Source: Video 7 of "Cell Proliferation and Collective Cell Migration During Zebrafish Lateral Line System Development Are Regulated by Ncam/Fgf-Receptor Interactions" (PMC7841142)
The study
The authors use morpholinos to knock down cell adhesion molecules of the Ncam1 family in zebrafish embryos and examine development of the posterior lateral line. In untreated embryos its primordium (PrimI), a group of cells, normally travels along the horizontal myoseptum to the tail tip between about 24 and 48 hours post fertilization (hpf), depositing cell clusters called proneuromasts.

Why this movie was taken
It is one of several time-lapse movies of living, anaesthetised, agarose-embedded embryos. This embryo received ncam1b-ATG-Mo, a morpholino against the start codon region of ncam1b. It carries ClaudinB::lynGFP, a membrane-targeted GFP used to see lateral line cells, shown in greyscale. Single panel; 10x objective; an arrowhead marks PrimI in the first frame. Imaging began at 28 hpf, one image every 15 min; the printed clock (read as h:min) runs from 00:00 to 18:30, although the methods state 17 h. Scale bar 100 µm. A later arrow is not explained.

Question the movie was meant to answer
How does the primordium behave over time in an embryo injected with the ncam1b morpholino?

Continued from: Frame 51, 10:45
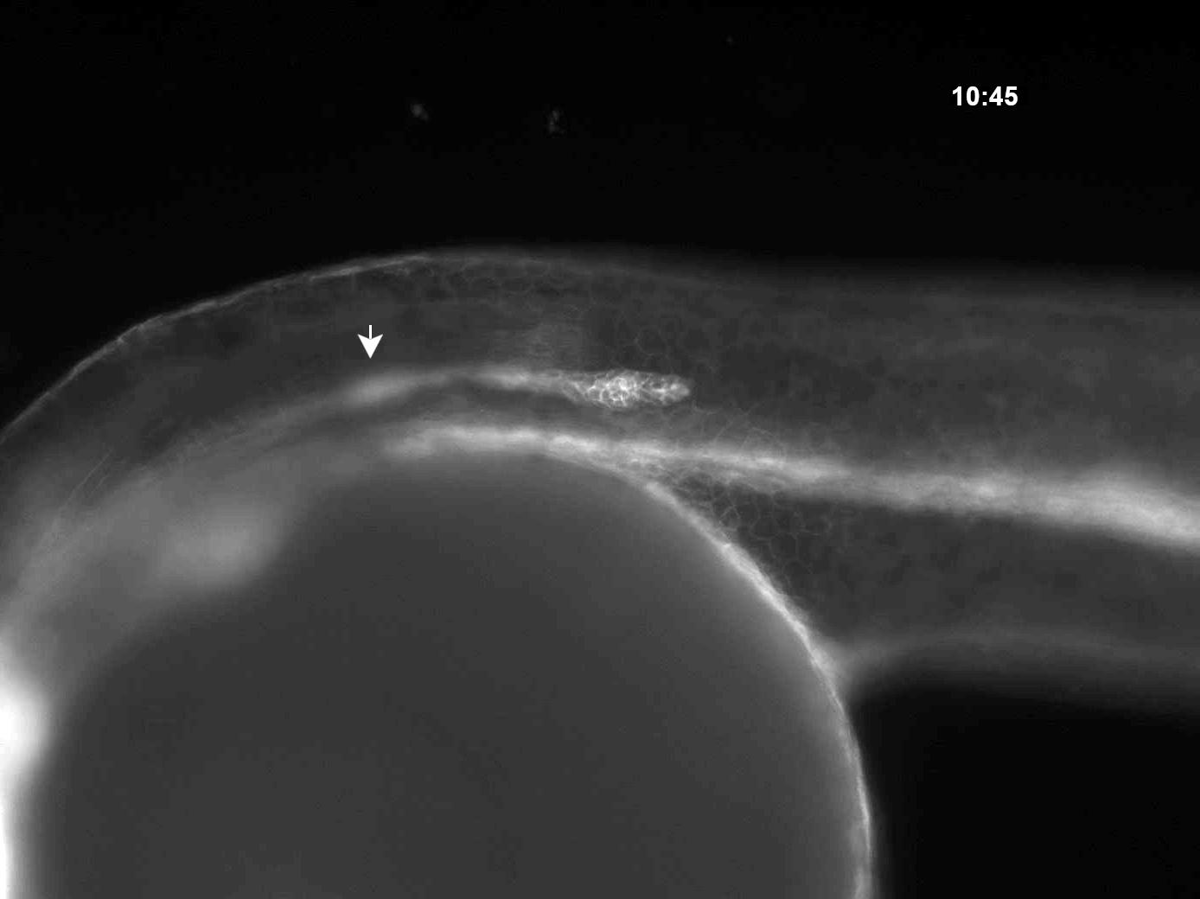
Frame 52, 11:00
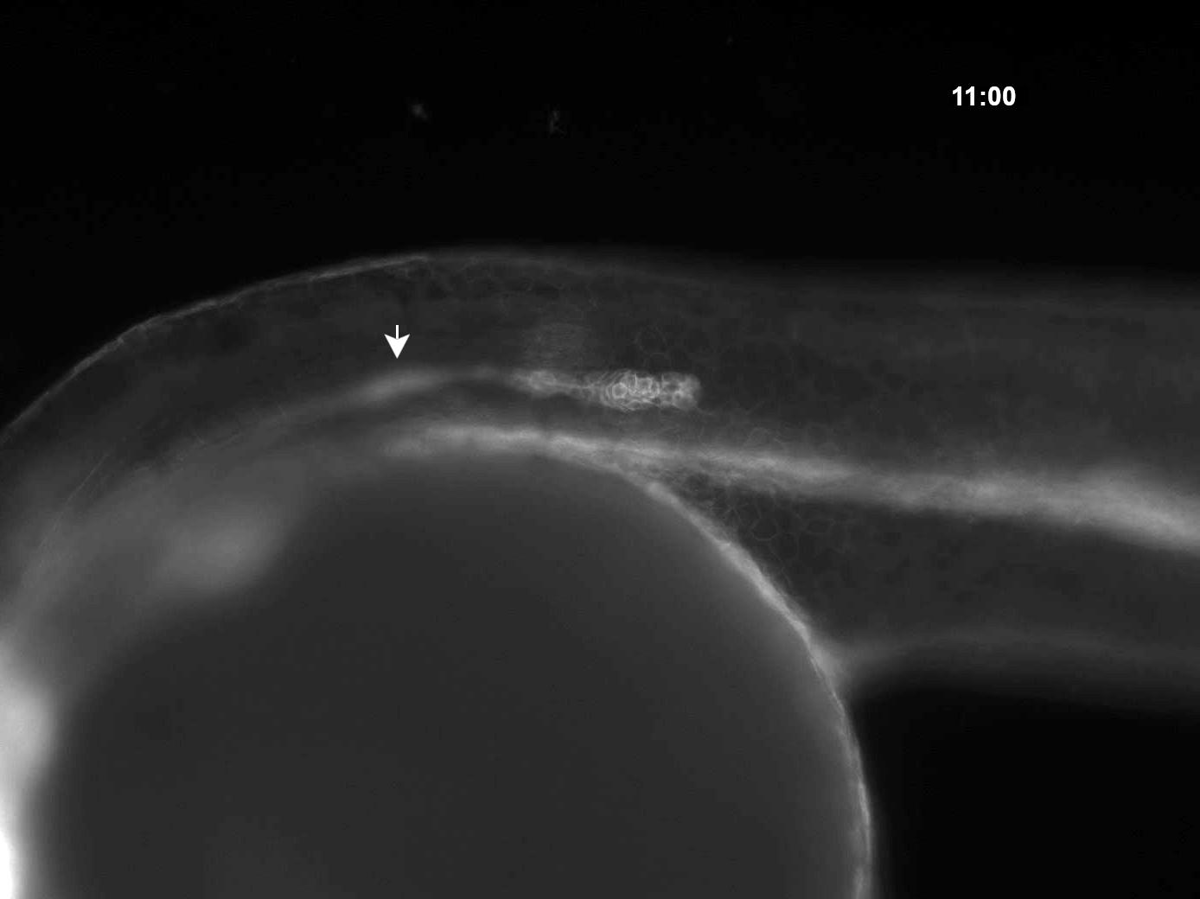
The primordium's front has stalled again while the cells behind it close up, repeating the stretch-and-compact cycle right after its fastest run. The leading edge gains only about 10 µm in 15 minutes and turns from a taper to a blunt end. The rear of the dense body draws up roughly 20–30 µm, and its cells pack into a shorter, broader group with crisp lynGFP outlines. Separation of the rear cluster therefore did not mark the start of steady migration; the front may still be losing traction or polarity intermittently.

Behind this body, a small cell group now sits apart across a narrowed but unbroken neck. It may be the next proneuromast forming, or slow cells that will catch up, as after 03:00. A larger, ring-like outline in the body could be a rounded dividing cell or part of a rosette.

The arrow moves tailward with the blurred first cluster, which seems to creep forward too. That alone is not abnormal: in a control-morpholino embryo from the same study, the first cluster creeps about 70 µm over some five hours after separation begins before it settles.

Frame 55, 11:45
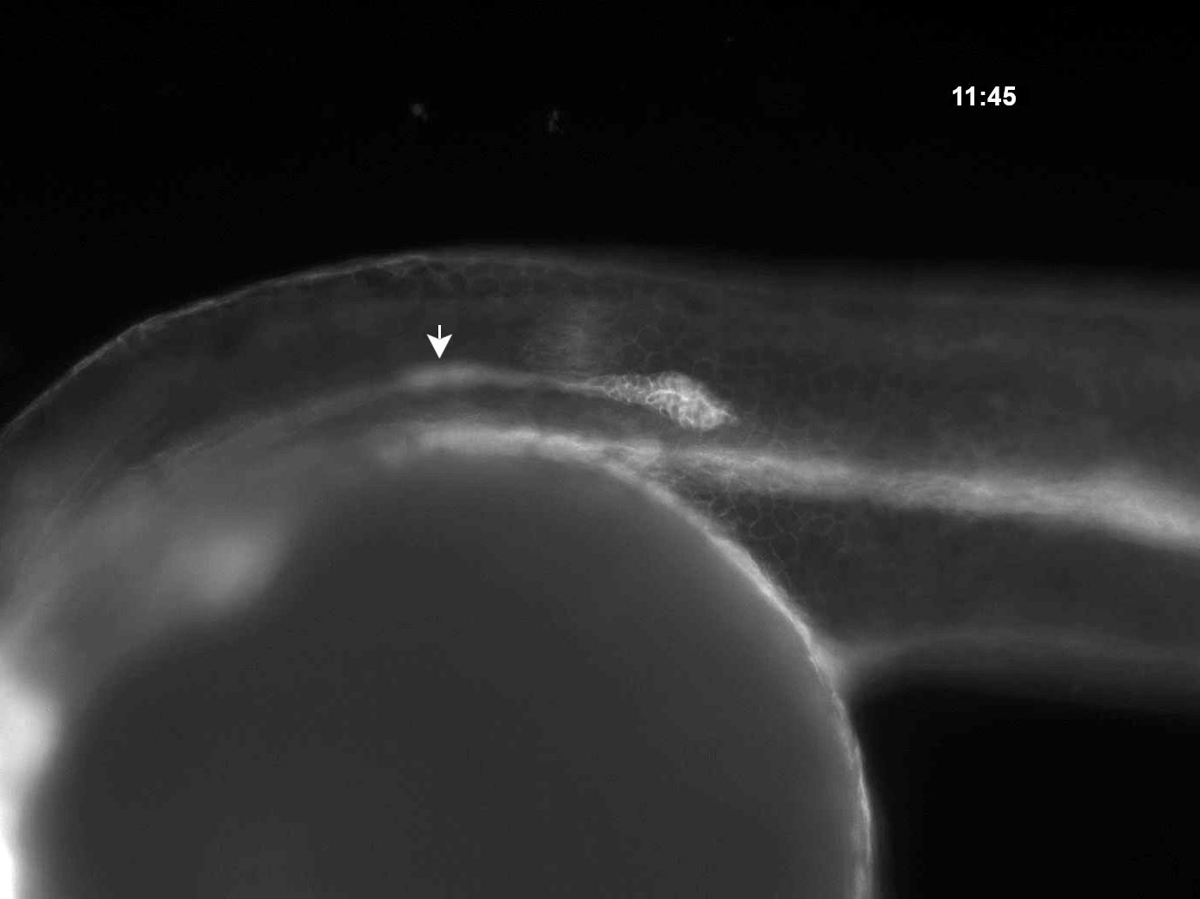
The trailing cells catch up with a slow front, so the primordium compacts again before its leading cells turn ventrally. The small group behind the neck rejoins the body by 11:30, so it was made of lagging cells and not a second proneuromast. The rear moves up about 60 µm, while the tip gains little at first and roughly 30 µm overall.

As the body shortens, a bright lynGFP seam appears along its middle at 11:30, with cells lying crosswise on either side, and curves with the body at 11:45. Closely apposed apical membranes, as in forming rosettes, could produce it, but so could cells piling over one another. By 11:45 the blunt front has become a point angled toward the pronephric duct. The leading cells have probably repolarised, but may be off the myoseptal path; a brief wobble like the earlier dorsal tilt is equally possible.

The marked first cluster also advances about 35 µm, trailing on its strand. It has separated from the body without yet stopping, so deposition is incomplete.

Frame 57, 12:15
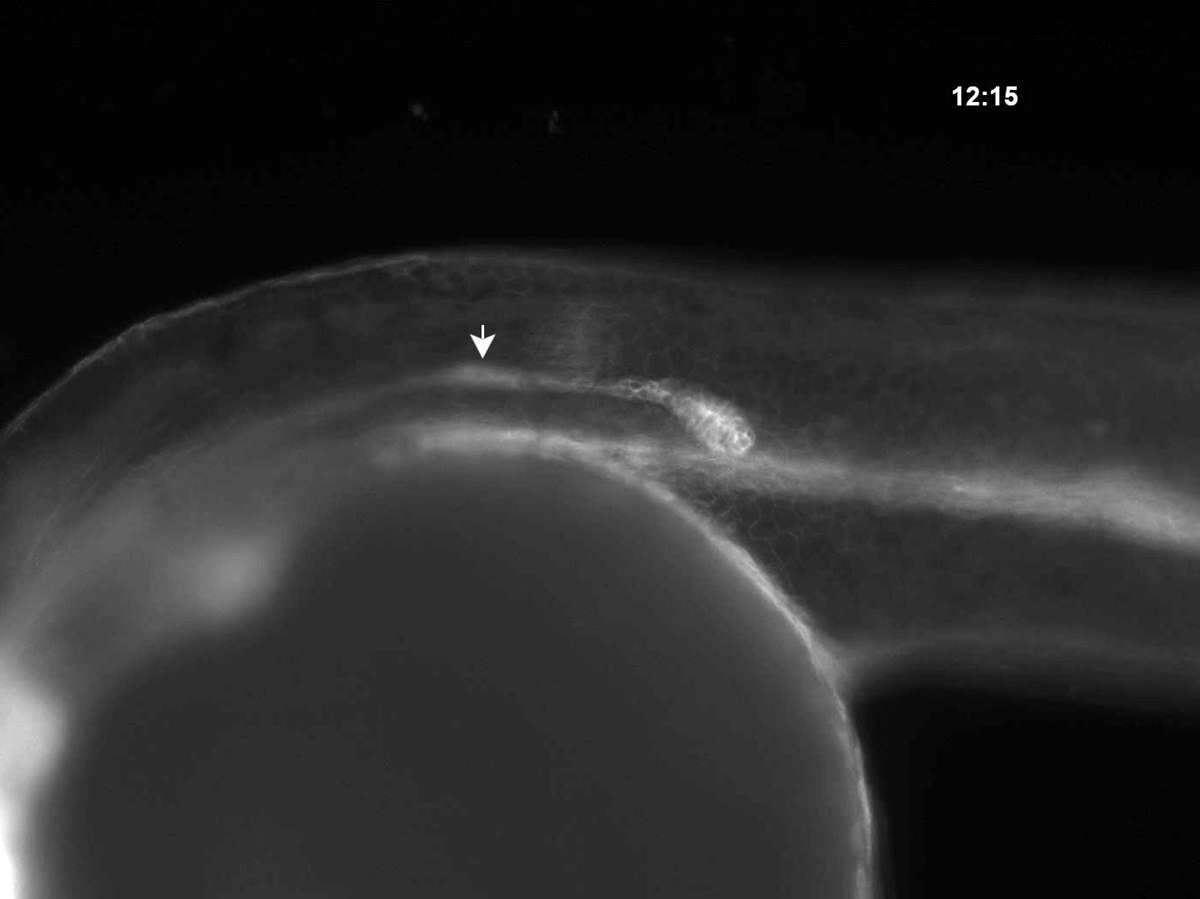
The primordium is steering off its tailward path: its leading cells keep heading ventrally, and the body swings after them. The front moves roughly 25–30 µm in half an hour, about normal speed but more ventrally than tailward, until its tip overlaps the upper edge of the pronephric duct in this view. A second interval of turning makes a brief wobble less likely. Weak reading of the myoseptal Cxcl12a stripe, or competition from pronephric Cxcl12a, could explain this, but neither ligand nor contact is visible.

The pointed front has become blunt by 12:00, and the dense body then packs into an ovoid. A large round lynGFP outline at the tip could be a dividing cell or one that has lost its protrusive shape. The seam along the body breaks up at 12:00 into a smaller bright patch, so if it marked a forming rosette, that arrangement is not stable while the body bends.

Behind the body, trailing cells draw out into a narrow chain that remains unbroken, so cohesion holds. The marked cluster still creeps forward by about 30 µm, so it has not settled.

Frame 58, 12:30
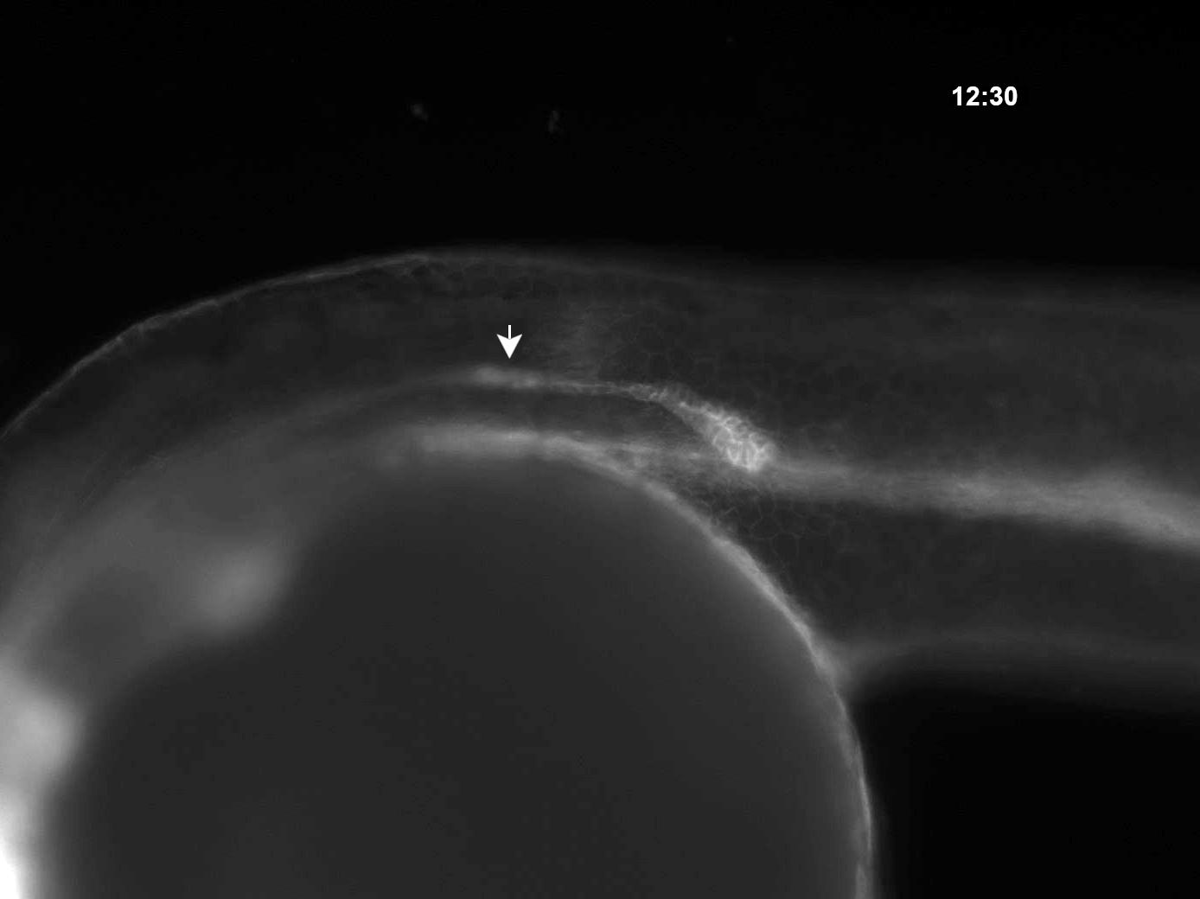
The primordium has resumed a faster, more tailward advance, although its path still angles toward the pronephric duct. The tip gains roughly 20 µm in 15 minutes, above the roughly 50 µm/h reported as the normal average (PMC7688310), moving at least as much tailward as ventrally, unlike in the previous half hour. This may mean that the leading cells are sliding along the duct's edge rather than heading into it, but this projected view cannot show contact or depth.

The rear shoulder barely moves, so the ovoid stretches into a wedge with its bulk at the front: the extension phase of the stretch-and-compact cycle has returned. The large round outline at the tip is no longer distinct and several narrower cells occupy that region. This fits a division or transient rounding better than lasting loss of shape, though I cannot follow daughters.

The marked cluster also advances about 20 µm, its strand unbroken and hardly longer. It is keeping pace with the front, perhaps towed through the strand or still self-motile, so this would-be proneuromast remains undeposited.

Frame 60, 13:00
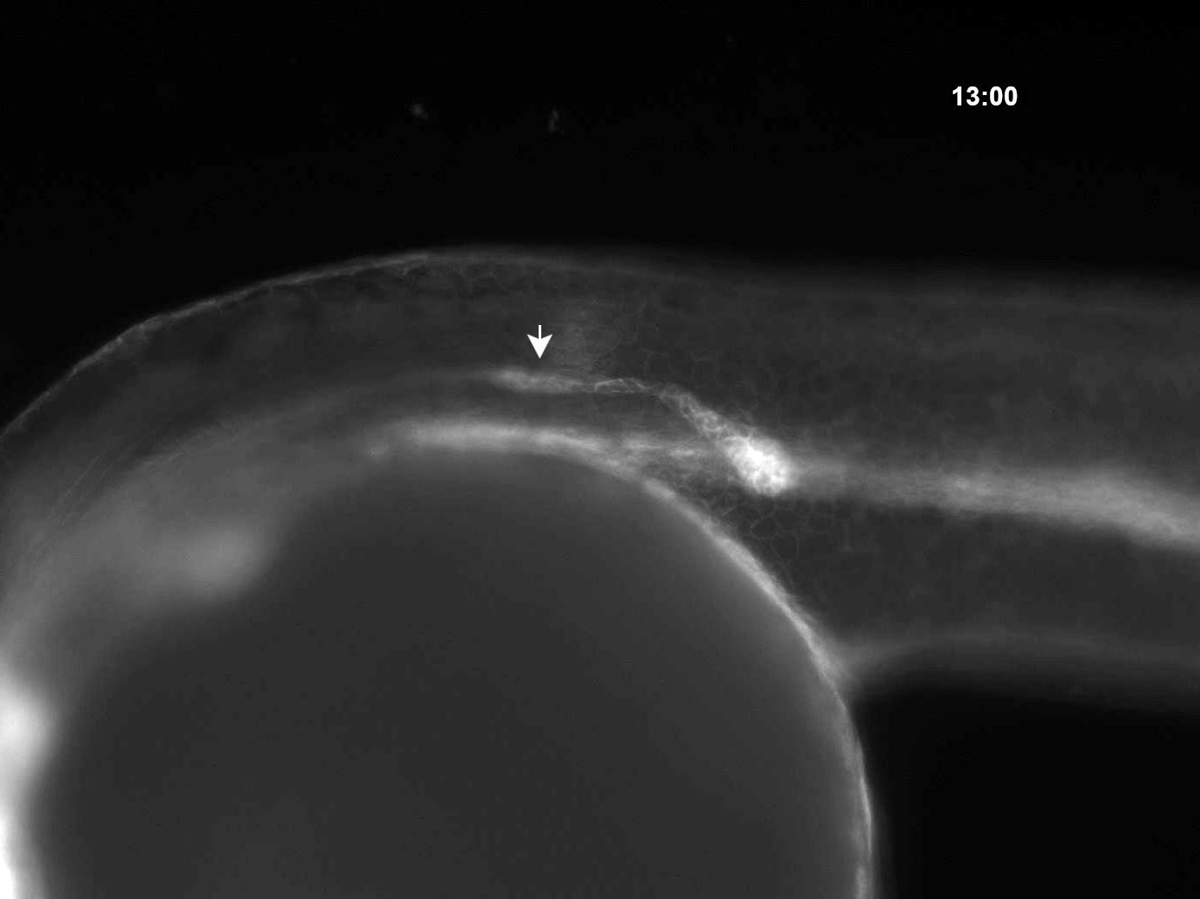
The primordium packs into a rounded head while its trailing cells are drawn out, so the faster advance I described at 12:30 was brief. The front gains only about 20–25 µm, mostly by 12:45, then nearly stalls. It moves about as much ventrally as tailward and now overlaps the pronephric duct more deeply. That weakens my suggestion that it was sliding along the duct's edge, and keeps competing pronephric Cxcl12a or poor myoseptal guidance plausible, although depth and contact remain unresolved.

The lynGFP signal becomes much stronger in this head than in the nearby duct, probably because membranes are crowding or overlapping; a focus change could add to it. Behind it, cells stretch into a slender chain with open, elongated outlines. Its continuity shows that cells still adhere, but the collective is sharing its movement unevenly.

The marked cluster advances about 20 µm and nears the chain's rear end, so it remains undeposited.

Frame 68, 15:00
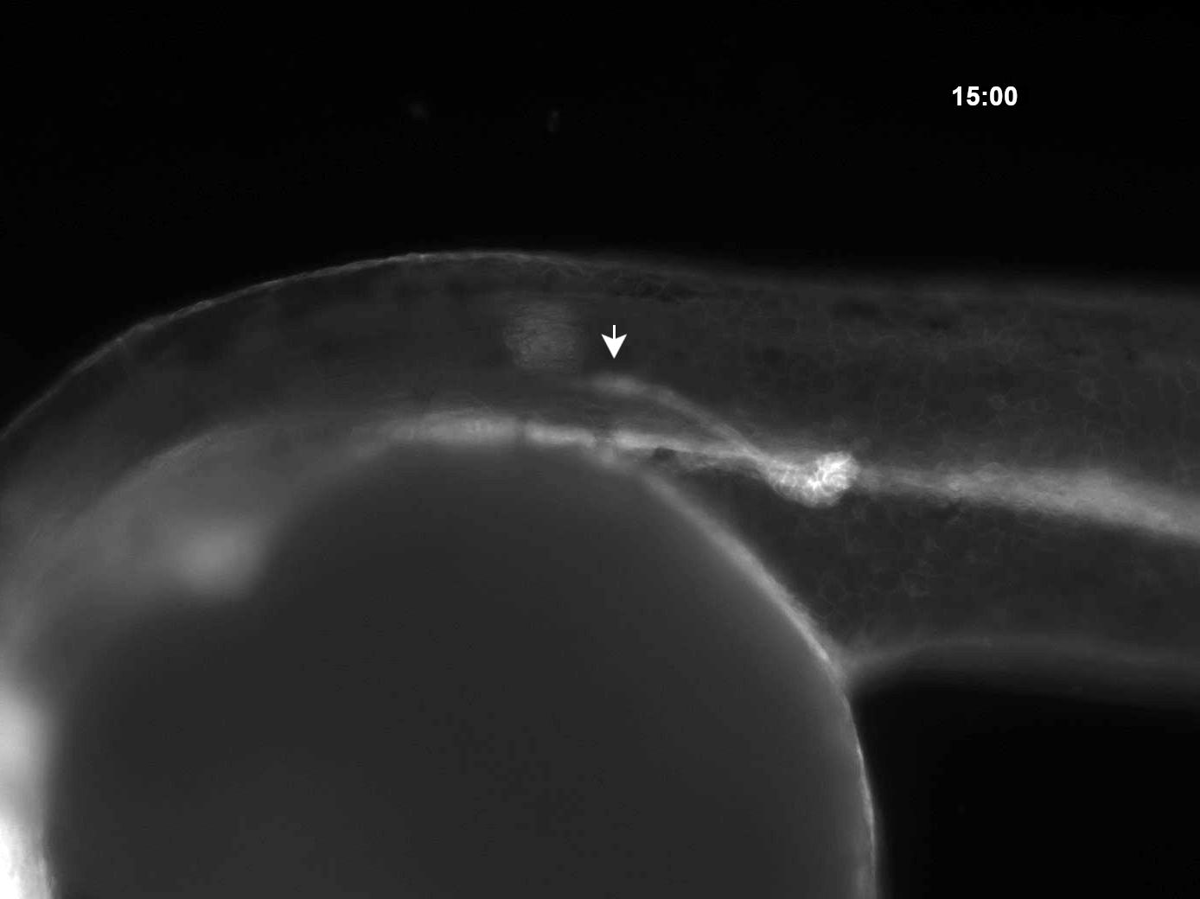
The primordium stops drifting ventrally and creeps tailward in line with the pronephric duct, while its trailing cells close up behind it. The front gains roughly 30 µm by 13:45, then only about 20 µm over the next 75 minutes. From 14:15 the leading cells swing dorsally, and by 15:00 they form an upturned lobe crowded with lynGFP-outlined cells. So the deeper overlap I stressed at 13:00 did not continue, and travel along the duct's edge is plausible again. The upturn may mean that the leading cells are searching between weak myoseptal and pronephric cues, but it could simply be crowding at a stalled front, as in the earlier dorsal tilt.

The marked cluster advances about 75 µm, more than the front, so the gap to the body shrinks by roughly a quarter without closing. In focus from 13:30 to 14:45, it is a small swelling whose membranes converge on a bright centre by 14:15, as in a small rosette, at the end of a chain one or two cells wide. Its cells advance by their own motility or by traction through the chain. The first control-morpholino cluster crept a similar distance in total, whereas this one has already gone much further since 10:45 and is still unsettled at about 43 hpf. Cohesion persists, so steady, directed movement looks the more impaired, although Ncam1b's specific role remains unproven.

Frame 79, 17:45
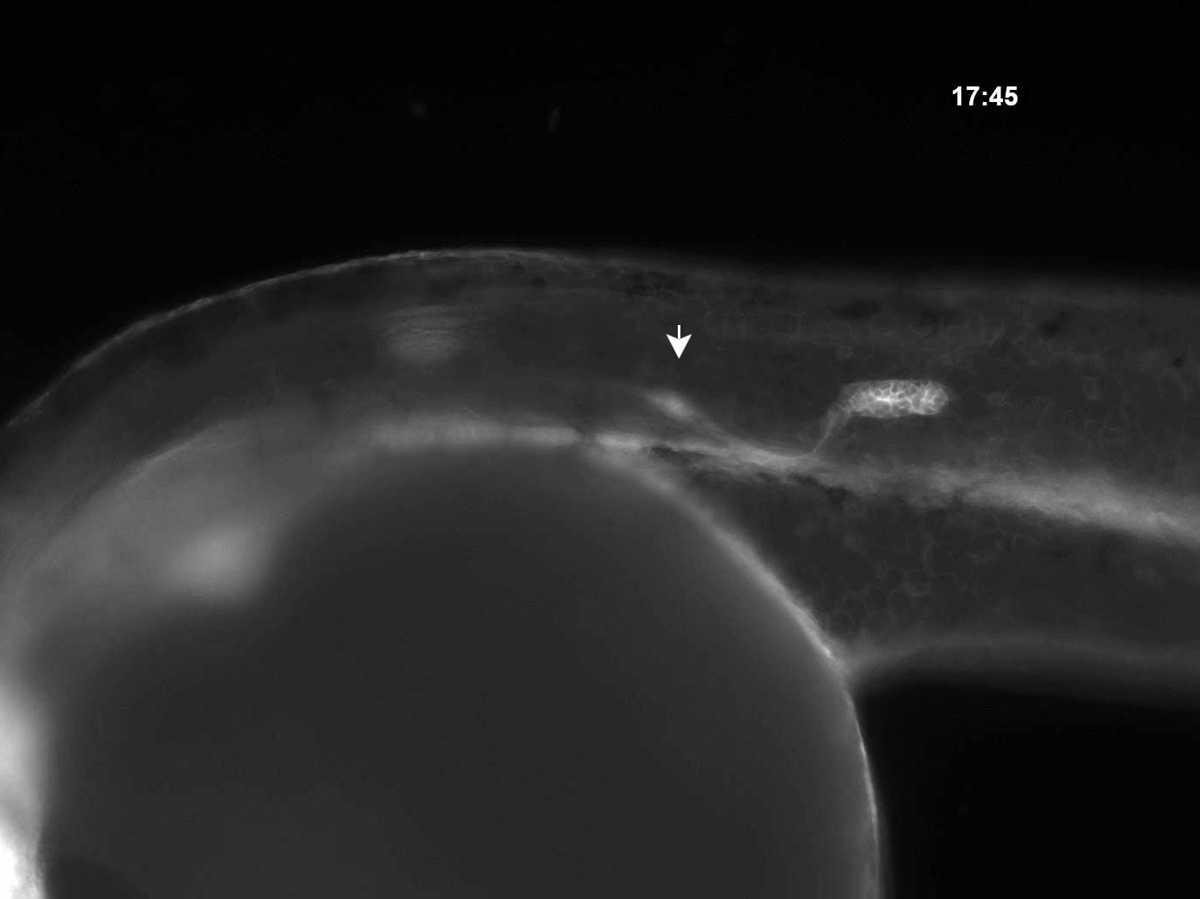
The primordium has corrected its ventral detour: its leading cells climb dorsally, then turn tailward and pull the body off the pronephric duct. The front rises roughly 60 µm by 16:00, about normal speed. It then turns sharply, and advances in spurts, pointed at 16:15 and 17:15 but blunt and slow at 16:45. By 17:45 the body lies parallel to the trunk axis, probably back on the myoseptal path. The upturn was therefore real reorientation, not mere crowding as I allowed at 15:00. Leading cells can still find a guidance cue, probably the Cxcl12a stripe, so guidance seems unreliable rather than lost.

Once the front has turned, the cells in the body draw their membranes together at a bright central focus, with wedge-shaped outlines around it from about 16:45. This is probably the constricted apical centre of a rosette, so epithelial organisation can still form. The trailing chain still dips to the duct and back up, tracing the detour without breaking. The marked cluster advances about 40 µm, mostly by 16:15, then slows while the body draws away; it may be starting to settle. Near 46 hpf, when normal migration is almost complete, the primordium remains in the anterior trunk.

